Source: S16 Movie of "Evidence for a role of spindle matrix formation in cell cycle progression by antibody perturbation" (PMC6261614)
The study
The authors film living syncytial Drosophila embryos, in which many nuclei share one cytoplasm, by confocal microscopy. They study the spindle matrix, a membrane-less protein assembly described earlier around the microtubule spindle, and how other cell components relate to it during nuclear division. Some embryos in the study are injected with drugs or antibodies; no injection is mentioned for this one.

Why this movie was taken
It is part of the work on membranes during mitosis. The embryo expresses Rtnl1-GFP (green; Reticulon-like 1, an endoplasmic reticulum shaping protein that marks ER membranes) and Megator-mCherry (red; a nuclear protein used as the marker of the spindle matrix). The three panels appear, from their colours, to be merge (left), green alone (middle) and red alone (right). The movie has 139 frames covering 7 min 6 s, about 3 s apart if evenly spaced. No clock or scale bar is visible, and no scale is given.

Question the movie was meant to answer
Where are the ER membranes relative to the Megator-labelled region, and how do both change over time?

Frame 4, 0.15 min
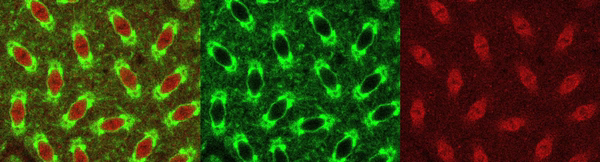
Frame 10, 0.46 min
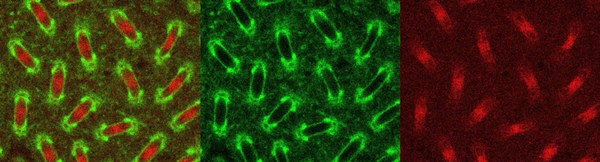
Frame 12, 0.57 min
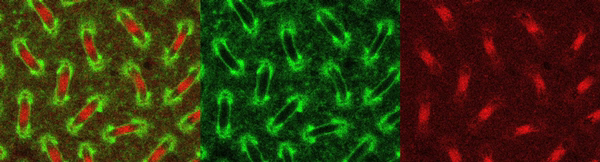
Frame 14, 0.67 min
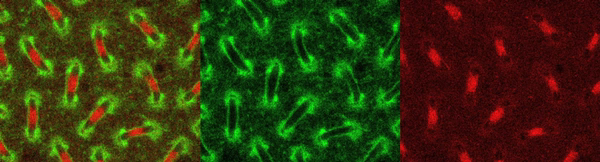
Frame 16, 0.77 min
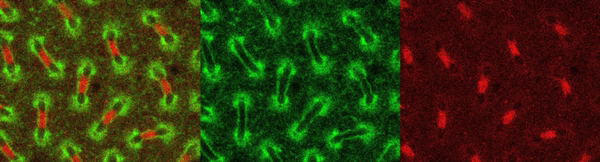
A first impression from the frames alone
Megator leaves the midzone while its ER sleeve still looks unbroken. Notes record summed Megator per spindle falling to about half its anaphase amount while both flanks remain visible, as surrounding cytoplasm brightens. Visible enclosure is therefore not enough to hold the assembly. Inference: late-mitotic dephosphorylation or loss of binding to the central spindle could release it through an already permeable sleeve, making retention chemical and not a matter of membrane confinement. Small gaps or Rtnl1-poor openings at this resolution would look the same.

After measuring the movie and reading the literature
Megator leaves midzone as ER fills it
Late in division in a fly embryo, the nuclear protein Megator drains from between the separating chromosomes over about 20-30 seconds while the membrane sleeve around it can still show both side walls, but the sleeve is narrowing and filling with membrane at the same time, so it is not an unchanged container.

What cannot be settled comes first. No movie pairs Megator with an inert tracer, none uses a tracer of Megator's size, and there is no z-stack, FRAP or cyclin perturbation. The cause of release is therefore untested.

As the chromosomes separate, Megator gathers at the midzone and then disappears. In 23 of 23 tracked spindles of one embryo (8 in the first division, 15 in the second) the amount in section fell, to 0.55 of the anaphase mean by frame 20 and 0.49 by frame 111. Before that it was steady while its central intensity nearly doubled. The cytoplasm brightens during the loss, so much of the protein is plausibly released, although the field mean also falls and the budget of one section does not close. A second Megator line, in S3, repeats the loss as a mean of 24 spindles.

The membrane half needs narrowing. In the first division 6 of 8 spindles have no detectable flank gap at frame 20, but only 4 of 8 at frame 21. In the second, about half fail before the loss begins and all 15 fail at frame 111. The sleeve also changes: its walls approach by about a third, its ER-free interior fills beyond what blur predicts, and crosswise ER bars appear. A lumenal ER marker in S17 behaves the same way.

Which comes first depends on the measure. Lumen ER reaches half its rise 3-4 frames before Megator intensity halves, in all 23 spindles, but blur inflates this lead, and by onset Megator loss begins with or slightly before ER entry. The bars do not reliably precede the fall. ER and Megator avoid each other along the axis, with a weaker negative value in the reversed control.

Is retention chemical? In S15, 70 kDa dextran inside the spindle matches the outside (0.97-1.02) while Greatwall stays excluded; for the late midzone this was judged only by eye. In S3 Megator falls well before midzone tubulin. Both favour retention by binding or assembly. Neither shows dephosphorylation, and sieving of very large complexes or displacement by ER remains possible.

The paper already argues that the envelope is not a major barrier, and draws Megator absent from the telophase midbody, but shows this movie only at metaphase. ER at the telophase midzone is known. Only the joint time course is left as new. A large dextran filmed with ER and Megator through anaphase would test it.

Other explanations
A. Displacement or squeezing by the closing, ER-filling sleeve. FOR: half-rise of lumen ER precedes half-fall of Megator intensity in 23 of 23 spindles; local exclusion. AGAINST: by onset Megator loss starts with or before ER entry; earlier narrowing concentrates Megator without loss. About 30% as a contributor, 15% as main cause.
B. Membrane release through gaps too small or Rtnl1-poor to see. FOR: strict continuity falls 7/8 to 4/8 (f14-21) and 8/15 to 0/15 (f103-111). AGAINST: already open to 70 kDa in S15. Not excluded for very large complexes. About 10-15%.
C. Focus or out-of-plane movement. FOR: single section, budget does not fully close, spindles shift about 35 px in x. AGAINST: flanks and bars stay in focus, cytoplasm brightens, both divisions and S3 repeat it. Under 5% as main cause.
D. Area effect. True for f14-16, but central intensity later falls 114 to 45 (f16-23); not the whole.
E. Central-spindle disassembly. AGAINST: midzone tubulin lags Megator in S3 and stays 62-70 while the lumen fills in S17. Loss of binding to persisting microtubules stays open.
F. Bleaching. AGAINST: timed to anaphase in both divisions, cytoplasm up, signal returns in nuclei. Rejected.

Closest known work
Nearest, opened: PMC6261614 (the source): same movie and same claim that the envelope does not confine; stops at metaphase in figures. 
PMC4331435 (opened at passages): Pdi-GFP sheath round the spindle, bright ER at the midzone at telophase, 'ER invagination at the central spindle'; same ER behaviour, no Megator. 
PMC6932760 (opened at passages): Rtnl1-GFP follows the spindle edge, then 'a series of strings' between daughters and bright midbody; same ER bars, no Megator. 
Not opened, abstracts only: PMC6706241 (B-cyclin degradation continues in anaphase and is needed for mitotic exit in Drosophila; a lead for the trigger), PMC6003134, PMC4114980. 
The authors' earlier matrix study (their ref 5) and the spindle-envelope confinement studies they cite were not found in the open search and may already show the Megator time course. 
LEFT AS NEW: only the measured joint course of Megator loss and ER filling of the midzone.

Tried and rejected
Bleaching, focus and bulk movement as main causes. Blur as the sole source of lumen ER, though blur does inflate the ER half-rise lead. 'ER enters first' as a general statement: rejected, because it holds for half-times of intensity and not for onsets or for the bars. A three-dimensional content estimate (0.24 at f20 and f111) assumes a round sleeve and was not relied on. S7 as an anaphase dextran test: no anaphase is seen. S3 frames are duplicated in pairs, and S4, S7 and S15 also contain repeats. S4 judged by eye.

